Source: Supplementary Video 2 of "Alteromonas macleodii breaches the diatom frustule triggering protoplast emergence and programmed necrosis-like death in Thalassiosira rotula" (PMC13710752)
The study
The authors grow the marine diatom Thalassiosira rotula, a single-celled alga enclosed in a silica shell (frustule), together with the marine bacterium Alteromonas macleodii, and use microscopy, cell counts and RNA sequencing to see how each responds to the other.

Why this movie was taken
It follows individual diatoms and their surroundings in coculture. Strains are T. rotula CCMP 3096 and A. macleodii ATCC 27126. Standard cocultures start at about 10 bacteria per diatom (1 million bacteria per mL), in glass-bottomed wells at 14 °C with a 12 h light:12 h dark cycle. This is a single panel of transmitted light microscopy; no stain or fluorescent marker is described. Four cells are in view at the start. The clock, top left, gives hours:minutes since the start of coculture. The methods give one image every 20 min for 72 h; 208 frames at that interval would span 69 h, yet the last frame reads 09:00, so the clock may restart after 60 h (unconfirmed). Scale bar 20 µm.

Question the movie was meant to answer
What, if anything, happens over time to the diatom cells and to the bacteria around them in coculture?

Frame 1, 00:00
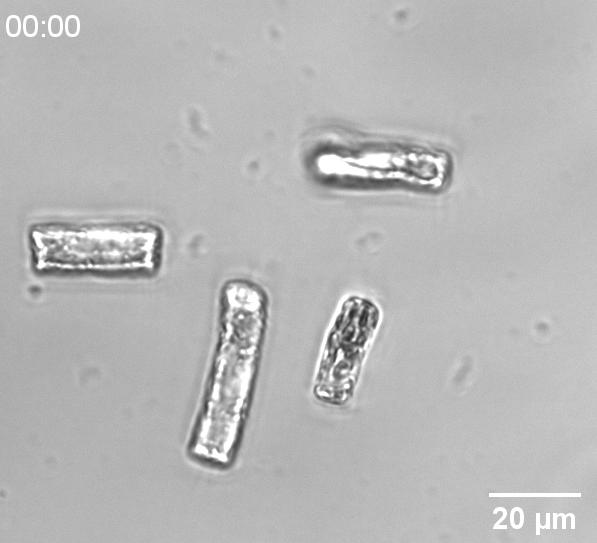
Two partners share this well: the photosynthetic diatom Thalassiosira rotula and the much smaller heterotrophic bacterium Alteromonas macleodii. Each diatom lives inside a rigid silica frustule, two valves joined by girdle bands, so the four cells show straight-sided, box-like outlines about 25 to 40 µm long. In healthy cells of this genus, thin cytoplasm with chloroplasts lines the wall around a large vacuole. Diatoms fix carbon in light and release some as dissolved organic matter. Alteromonas, a fast-growing, motile copiotroph, can feed on it, and in other systems bacteria gather in this nutrient-rich phycosphere. Bacteria may return vitamins or recycled nutrients, compete with the alga, or harm it. The experiment asks which relationship develops, and whether it changes with time.

At the start, all four frustules look whole and no bacterial layer surrounds them. Three cells have bright, refractile interiors; the fourth, the smallest, has darker, coarsely granular contents, perhaps from a different focal height, chloroplast arrangement or physiological state. Without a chlorophyll signal, viability cannot be judged. The sparse faint specks in the medium are probably bacteria, some out of focus, though debris is possible; they show no obvious clustering around any diatom.

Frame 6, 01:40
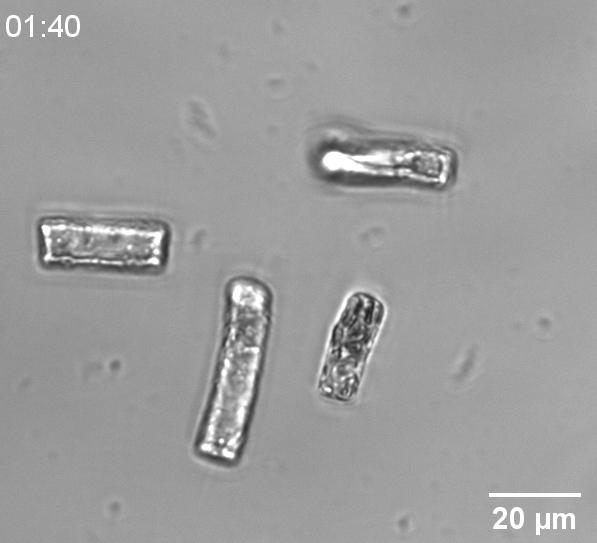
The diatoms keep their shells and overall form, while the material inside them keeps rearranging. In the rectangular cell, small granules change place from one image to the next. In the longest cell, a sharper cross-boundary appears by about 00:40 next to the darker zone near one end and persists. Cytoplasmic streaming or chloroplast movement probably explains this, as both occur in living diatoms, but a slight focus change or passive granule motion could contribute, so viability remains unproven. The boundary alone is not evidence of division, and no cell separates or lengthens clearly.

The bacterial side shows no response yet: no layer builds on any frustule and the medium does not become visibly more crowded. Several faint elongated marks hold position relative to the diatoms and span several micrometres, too long for single bacteria, so they may be small groups of attached bacteria, particles carrying bacteria, or debris. Other small specks appear and vanish between images, consistent with swimming or drifting bacteria, though 20-minute sampling cannot tell which.

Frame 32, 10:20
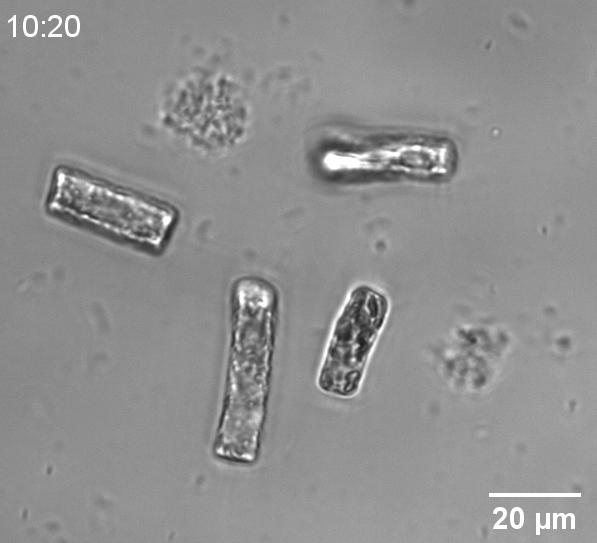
The bacteria are probably building surface colonies beside the diatoms, not on them. Two faint marks, one a short distance from the rectangular diatom and one beyond the smallest, begin to swell by about 03:40 and become granular clusters roughly 19 and 15 µm across. Both stay in place and spread in one plane, so they probably sit on the glass and began as small founding groups of bacteria or as particles that bacteria colonised. Gradual growth in place suggests division with daughters held together, perhaps by secreted polymer, as in a young biofilm, but swimming cells may also join, and 20-minute sampling cannot separate the two. Dissolved carbon released by the diatoms could feed this growth, as could the medium or detritus.

The diatoms keep intact frustules with no bacterial coat. Their contents still shift: the longest cell's cross-boundary is lost by 04:40, arguing against a division septum, and its interior becomes less bright and more granular. The rectangular and longest cells pivot, probably passively, since centric diatoms do not glide. Neither harm nor benefit to the diatoms is evident yet.

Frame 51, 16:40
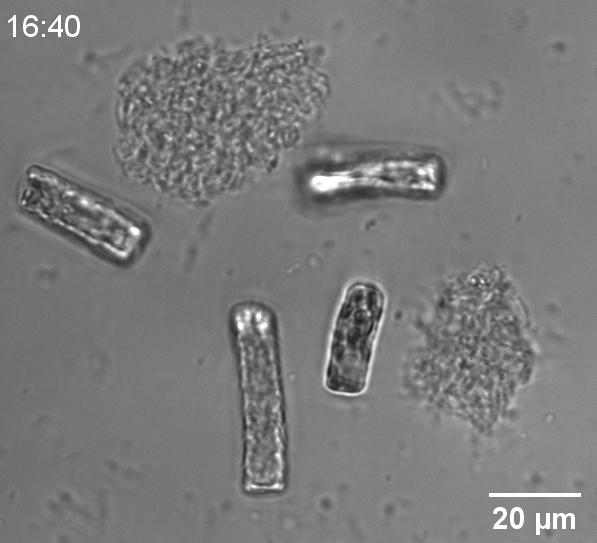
The bacteria are in vigorous growth, both as surface colonies and around them. The colony near the rectangular diatom spreads from about 19 µm to roughly 46 by 40 µm, and the one beside the smallest diatom from 15 to about 28 by 37 µm. Each covers between four and five times its former area in 6 h 20 min, a doubling time near 3 h if the clusters stay flat. Such similar, steady expansion favours division in place over chance recruitment. So do two small groups: a rod-like speck between the diatoms becomes a short row, and a single rod beyond the end of the diatom nearest the larger colony becomes a folded chain of rods, probably daughters staying together. Joining cells could still contribute: the larger colony's lobe extends over a spot where a faint group sat. Bacteria-sized specks in the cell-free areas also roughly double, so the population is probably multiplying outside the colonies too.

The diatoms remain uncoated and undivided, though the larger colony now reaches nearly to one cell's end. The rectangular cell shifts away from it by several micrometres, perhaps nudged through unseen matrix, but the longest cell also moves without a colony beside it, so drift is equally plausible. Their contents rearrange further; injury is not evident.

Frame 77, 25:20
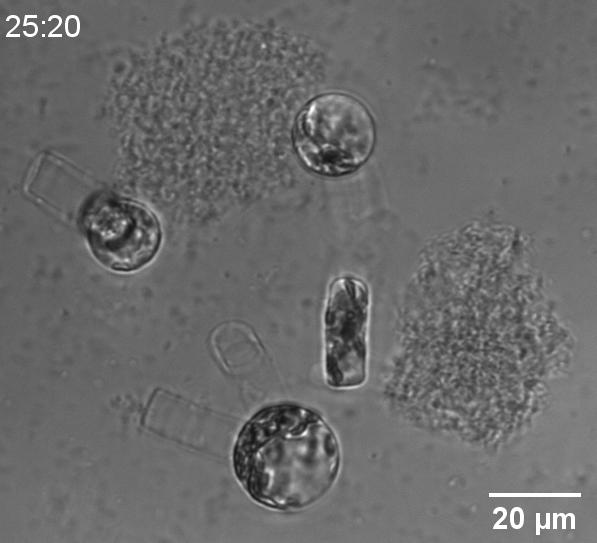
Three of the four diatoms leave their rigid frustules and round up. Two begin to bend or bulge from about 20:20. The longest cell bends sharply at 21:40, pushes its two shell halves apart, and leaves both empty by 23:00. The rectangular cell emerges more slowly and is only partly out at 25:20. The spheres reach about 16 to 23 µm, roughly twice the old shell width. The largest holds perhaps double its former volume, so water uptake into the vacuole probably drives much of the swelling. Bending where the shell halves meet and swelling into a sphere resemble egg-cell and auxospore formation in a related diatom (PMC5501676), the stage in which diatoms restore size lost through repeated division. Smooth margins and retained chloroplasts argue against simple lysis, but bacterial or osmotic damage could also release protoplasts. Without visible gametes or a new frustule, neither the sexual route nor viability is established.

The smallest diatom stays enclosed, though a faint rounded bleb appears against its base by about 23:40. The longest cell opens without touching a colony, so contact is not required, though a diffusible signal remains possible. Both colonies abruptly stop spreading near 20:00 to 21:00, and the rise in free specks, after nearly doubling again, levels off by about 24:00. A shared limit such as nutrient exhaustion is probable.

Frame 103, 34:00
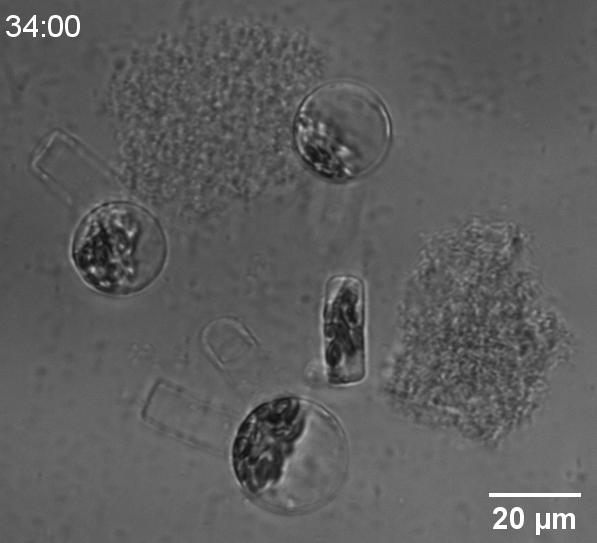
The three released cells keep swelling, then each becomes strongly polarised, drawing its chloroplasts and dense cytoplasm to one side and leaving the rest of the sphere clear. The largest does this by 28:20, while the other two follow around 31:00 to 34:00. The rectangular diatom finishes leaving its shell first, by about 26:20. Diameters now reach about 21 to 25 µm, and the sphere beside the larger colony gains roughly two-thirds in volume, so water uptake probably continues.

The same sequence at staggered times suggests a developmental programme and fits the auxospore reading. In another centric diatom, the protoplast contracts away from one side of the auxospore wall before each first valve forms (PMC3411613). The clear region could equally be an enlarged vacuole, or the polarisation a sign of degeneration; no new valve is visible.

The smallest diatom stays enclosed, with the faint bleb still at its base, showing that the response is not uniform even next to a colony. A second rounded body, several micrometres across, appears beside it at 27:20, lodges at one of the empty half-shells until about 33:20, then leaves. It may be a shed fragment or vesicle, but its origin is not seen. Both colonies keep nearly the same outline, and the pattern of bacteria inside them now hardly changes between images, so division as well as spread has probably slowed sharply.

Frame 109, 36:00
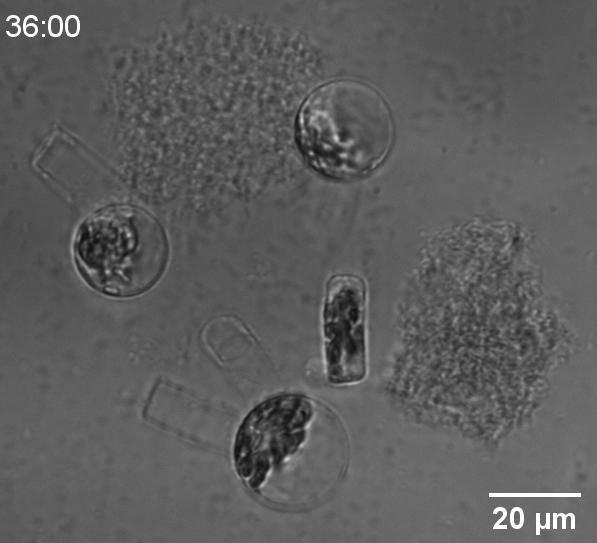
The released diatoms swell little over these two hours and mainly rearrange what is inside them. The largest sphere stays near 25 µm and the other two near 21 to 22 µm, so water entry has slowed, although a slow continued uptake would be too small to detect over so short a time. The clearest change is in the sphere beside the single empty half-shell: its chloroplast-rich mass draws into a more compact clump by 36:00, with short strands reaching toward the wall. These may be cytoplasmic strands crossing the vacuole. In the largest sphere, the chloroplast mass changes shape repeatedly but stays on the same side.

Such reshuffling within smooth, intact outlines fits living, motile cytoplasm anchored by the cytoskeleton, although passive granule motion or slow degeneration is not excluded. The contraction could precede deposition of a first new valve, but no sphere has flattened or shown a new silica face, so the auxospore reading remains provisional.

The smallest diatom stays enclosed while its contents shift, and neither colony spreads measurably.

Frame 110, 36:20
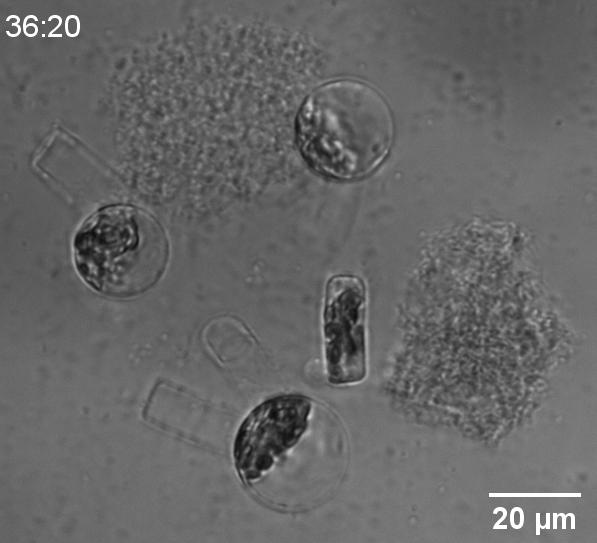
The released diatoms keep reshuffling their contents, with no measurable size change in 20 minutes, and one rearrangement partly reverses. In the sphere beside the single empty half-shell, part of the compact clump seen at 36:00 spreads back along the wall while its upper part stays rounded, and its short strands give way to loose granules. That contraction now looks like a passing fluctuation, so it is weaker evidence for an approaching first valve than I suggested. In the largest sphere, the chloroplast mass stays on its side but draws together slightly, its ragged inner edge becoming smoother.

All three cells keep their polarity while the details change, as expected if cytoskeletal motors move chloroplasts around a large vacuole. Passive settling or slight rotation of the sphere could contribute. No sphere flattens or shows a new silica face.

The smallest diatom also shifts its contents but remains enclosed, and neither bacterial colony spreads or thins measurably.

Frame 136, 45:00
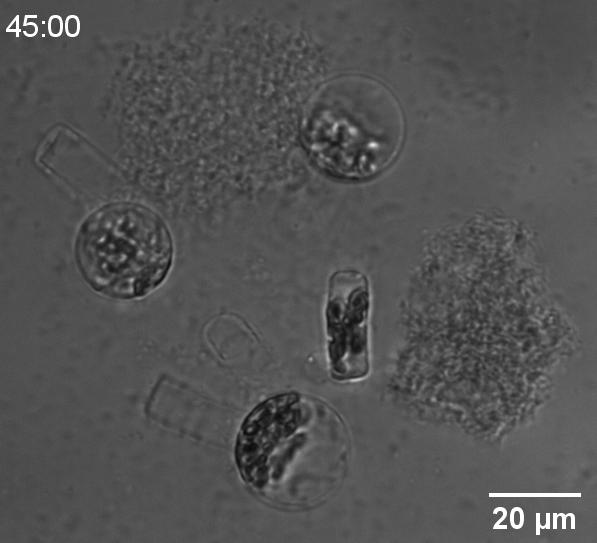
The released diatoms are still rearranging their contents, and one loses its visible polarity. In the sphere beside the single empty half-shell, the chloroplasts are on one side at 39:00 but scattered across the whole disc by 39:40, and stay so to 45:00. Such an abrupt, whole-cell change is what the sphere rolling until its chloroplast-rich side faces the lens would give, although rapid chloroplast transport along cytoskeletal tracks is possible. If it rolled, the cell may still be polarised, and its new look says little for or against auxospore maturation.

The other two spheres stay polarised. The one beside the larger colony packs its chloroplasts tightly by 39:20, then loosens them, and swells by about 1 µm, so it is probably still taking up water. The largest sphere keeps its size while an elongated clump separates from its main mass. No new silica face appears.

The smallest diatom draws its contents back from one end, leaving a widening clear zone there, and gathers its chloroplasts into an X shape by about 43:40, perhaps along cytoplasm bridging the vacuole, without lengthening or opening. The bleb at its base now shows a small granule that changes place inside it. The bacterial colonies still do not spread.

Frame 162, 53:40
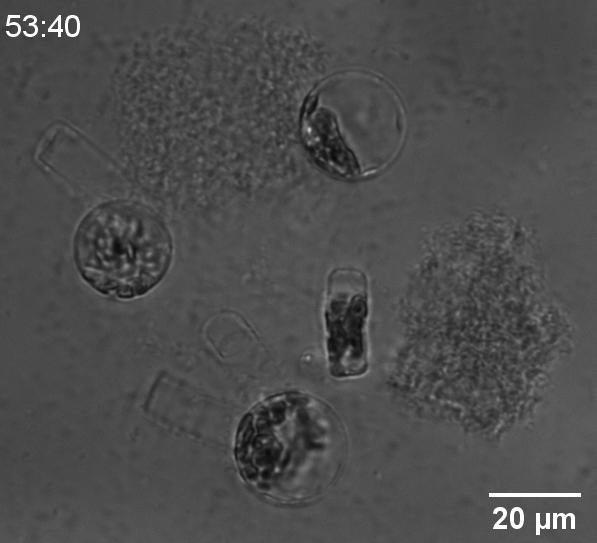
The released diatoms now diverge in size as well as in the arrangement of their contents. The sphere beside the larger colony widens by a further half to one micrometre, while the largest loses more than 1 µm as its clear-side wall moves inward from about 45:00, so water is probably still entering one vacuole and leaving the other. The clearest internal change is in the sphere beside the colony: between 46:20 and 48:00 its loose chloroplasts gather against the colony-facing side, and by 52:20 they form a narrow lens with ends tapering to the wall, which thickens again by 53:40. An enlarged vacuole pressing the cytoplasm aside could explain this, as could a protoplast retracting from its wall before making a valve, degeneration, or the sphere rolling so that we see the layer edge-on. The partial reversal argues against a fixed final state.

The largest sphere keeps its chloroplasts on one side, though a dark cluster extends into the clear region by 53:40. The third stays scattered at nearly constant size. No sphere shows a new silica face, some 30 hours after the last shell opened, so auxospore maturation remains unproven.

The smallest diatom holds its X until about 52:20, then packs its chloroplasts together without dividing or opening. Neither colony spreads.

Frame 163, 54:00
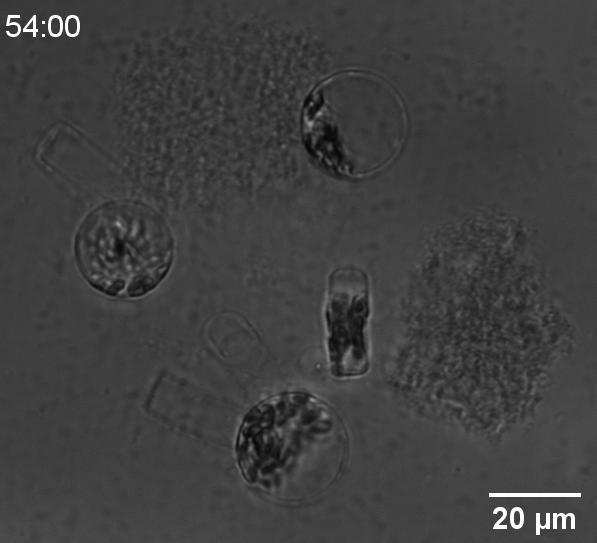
The released diatoms keep redistributing their chloroplasts, with no measurable size change over these 20 minutes and no new developmental step. In the largest sphere, the dark cluster that reached into the clear region is now sharper and appears continuous with the main mass, leaving a clear sector on one side. Chloroplasts probably moved within cytoplasm around or across the vacuole, though a small focus change could make part of the mass newly visible.

In the sphere beside the larger colony, the chloroplast mass thins again and its smooth inner edge becomes ragged, so the thickening at 53:40 was probably another fluctuation rather than steady retraction before valve formation. The third stays scattered, with two dark bodies, probably chloroplasts, now distinct at its wall. Intact outlines argue against bursting but do not prove viability.

The smallest diatom remains enclosed and tightly packed, and neither bacterial colony spreads or invades a sphere.

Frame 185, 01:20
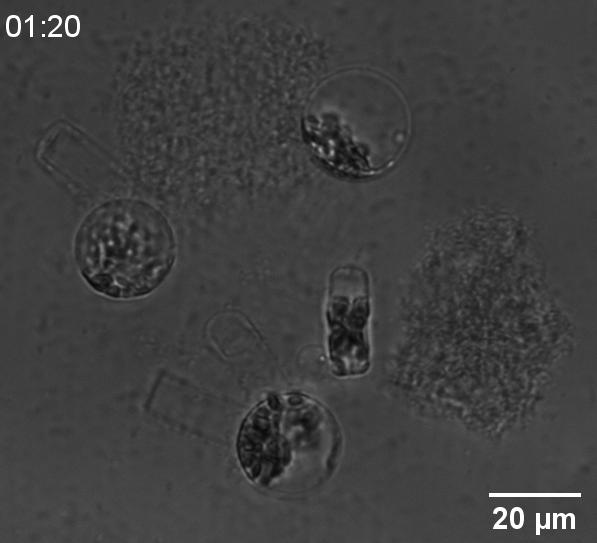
The largest released diatom keeps shrinking. Its diameter falls by a further 1.5 µm or so, to about 23 µm, mostly after 56:20, as the wall on its clear side moves inward, a loss of roughly one-sixth of its volume if it stays spherical. Water leaving the vacuole is the likeliest cause. That could reflect a protoplast contracting before its first valve or declining turgor in a stressed cell, though slight rotation or defocus could contribute. Its chloroplasts spread, regroup and then split into a dense half and a looser clump, with a thin dark strip along the opposite wall by the end. No flattened silica face appears.

Beside the larger colony, the sphere's chloroplast layer thickens, thins by 57:40 and thickens again, so this remains reversible movement, while the sphere itself continues to widen slowly. The third sphere stays scattered. The smallest diatom regains its X arrangement, evidence against its packing being permanent collapse. Neither colony spreads.

The clock restarts after 60 h, making this about 61 h 20 min.

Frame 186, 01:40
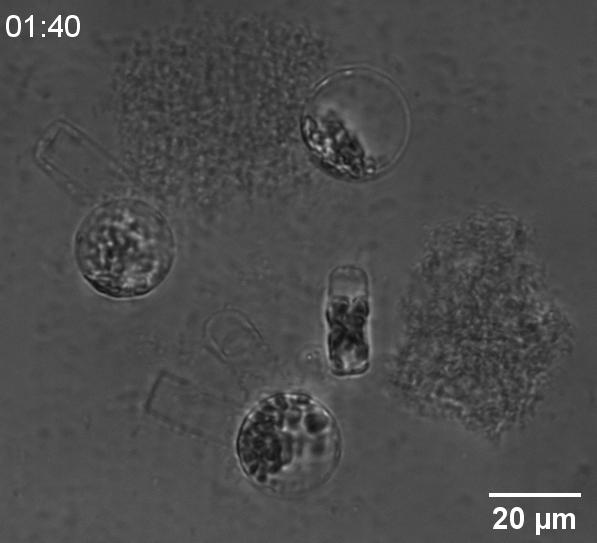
The largest released diatom is rearranging its chloroplasts again, while its shrinkage pauses. Its diameter stays near 23 µm, so there is no sign of further water loss over these 20 minutes. The looser clump breaks up into separate rounded dark bodies, probably individual chloroplasts or small groups, spread along the upper wall and into the formerly clearer side. The dense half stays in place, and the thin strip along the opposite wall is no longer distinct. Transport in cytoplasm lining or crossing the vacuole could separate the bodies this way, but a slight focus change or rotation may also have brought different ones into view. The strip therefore gives no support for a forming valve.

The sphere beside the larger colony keeps its one-sided chloroplast layer, and the third stays scattered, with only small shifts at its wall. The smallest diatom remains enclosed with its X arrangement, now less crisp. Neither bacterial colony spreads, and no diatom bursts or forms a visible new shell.

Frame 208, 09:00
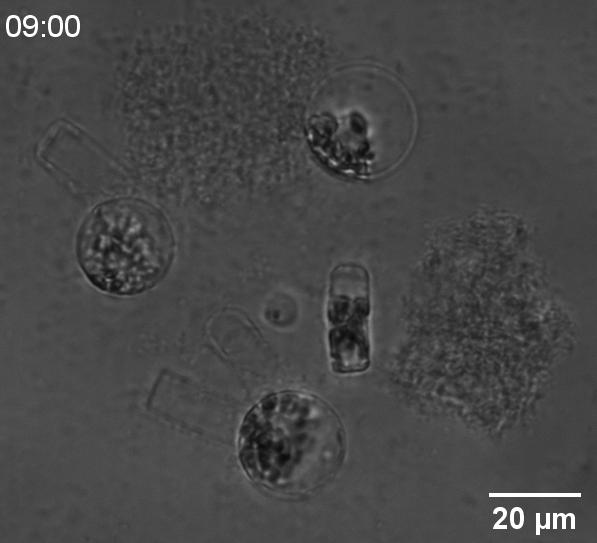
Water uptake is probably still enlarging the sphere beside the larger colony, which widens by about 1 µm to roughly 25 µm and now exceeds the formerly largest sphere. Its chloroplast layer thins by 04:00, then breaks into rounded clumps that reach toward the clear vacuole. The formerly largest sphere stops shrinking and may regain about half a micrometre, which weakens irreversible turgor loss as an explanation. The third stays near 21 to 22 µm with scattered chloroplasts.

The bleb that has sat at the smallest diatom's base since about 23:40 comes free. It grows distinct and about 7 µm across by 06:20 to 06:40, with its granule changing place inside from image to image, then shifts roughly 11 µm, and out of the focal plane, by 07:40. It is most likely a vesicle or membrane-bound fragment shed by that diatom, perhaps a sign of stress, with the granule tumbling freely in its fluid; nothing identifies it as a gamete.

The smallest diatom's X gives way to two chloroplast groups by 09:00, without a visible septum, and one end of its shell stays clear. Neither colony spreads. By about 69 h no diatom has burst or built a visible new valve, so completed auxospore development remains unproven.

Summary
Thalassiosira rotula photosynthesises inside a rigid silica frustule, releasing carbon that may feed Alteromonas macleodii. From about 03:40, two granular clusters, probably bacterial biofilm colonies on the glass, grew beside the diatoms, quadrupling or more in area between 10:20 and 16:40. Bacteria-sized specks in the open areas multiplied about fivefold over the first day. Colony spread stopped abruptly near 20:00 to 21:00, and the specks levelled off by about 24:00, perhaps through nutrient limitation.

Around then, three of four diatoms began to emerge. Their shells bent or bulged from about 20:20, leaving empty halves as the protoplasts rounded up and swelled, probably by vacuolar water uptake, to 21–25 µm by 34:00–36:00. This resembles auxospore formation, by which diatoms restore lost size. All three became polarised by 34:00, then repeatedly rearranged their chloroplasts. One abruptly looked scattered by 39:40, perhaps because it rolled. The largest shrank by 2 to 3 µm between about 45 h and 61 h, while the one touching the larger colony kept enlarging slowly to the end.

The smallest diatom stayed enclosed, though its contents drew back from one end and a bleb at its base, present from 23:40, came free near 67 h. By the final 09:00 (about 69 h if the clock restarted), no sphere had burst or formed a visible new valve.

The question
The movie answers partly. It clearly shows that most diatoms do not divide but leave their frustules and become large, smooth-walled spheres, while probable bacterial colonies expand nearby without visibly coating them. The 00:00 and 16:40 frames show whole shells and colony growth; 36:20 shows empty half-shells and polarised spheres; 54:00 and the final 09:00 show the spheres persisting as chloroplasts rearrange and colony spread stays stalled.

It does not show why. There is no diatom-only control, only four cells, no viability or bacterial label, and no completed valve. In the study's companion coculture movie, diatoms open at nearly the same time without a large colony beside them, so touching a colony is not needed. There, three of four spheres later collapse between images and dense, probably bacterial, masses take their place, so spheres can die. In other work, a related Alteromonas attaches to and breaks down another Thalassiosira when organic nutrients are supplied (PMC10653928). Auxospore formation fits the opening and swelling, but bacterial or osmotic stress remains possible, and causation, benefit and harm stay unresolved.

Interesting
1. The narrow, roughly 10 µm shells released spheres more than twice as wide, suggesting size restoration. The smallest diatom is similarly narrow yet never opened, so width alone may not decide; cell-cycle stage or health could. Confidence is low to moderate for auxospores, since none built a valve, and low for the cause. Follow larger samples with axenic controls, silica-deposition dye, DNA stain and meiotic-gene expression.

2. Colony spread stalled just as shells began opening, and the bacteria inside the colonies then hardly changed position. A shared nutrient limit, a signal from dense bacteria, or coincidence could explain this. Confidence is high in the timing and low in any link. Add cell-free filtrate or nutrients at defined times, using labelled bacteria to measure continuing division.

3. Chloroplast polarity repeatedly changed and partly reversed, and neighbouring spheres changed size in opposite directions. This suggests active cytoskeleton and turgor regulation, though rolling, focus shifts or degeneration could contribute. Confidence is low to moderate. Use three-dimensional chlorophyll imaging with actin inhibitors, membrane-integrity dyes and osmotic shifts.

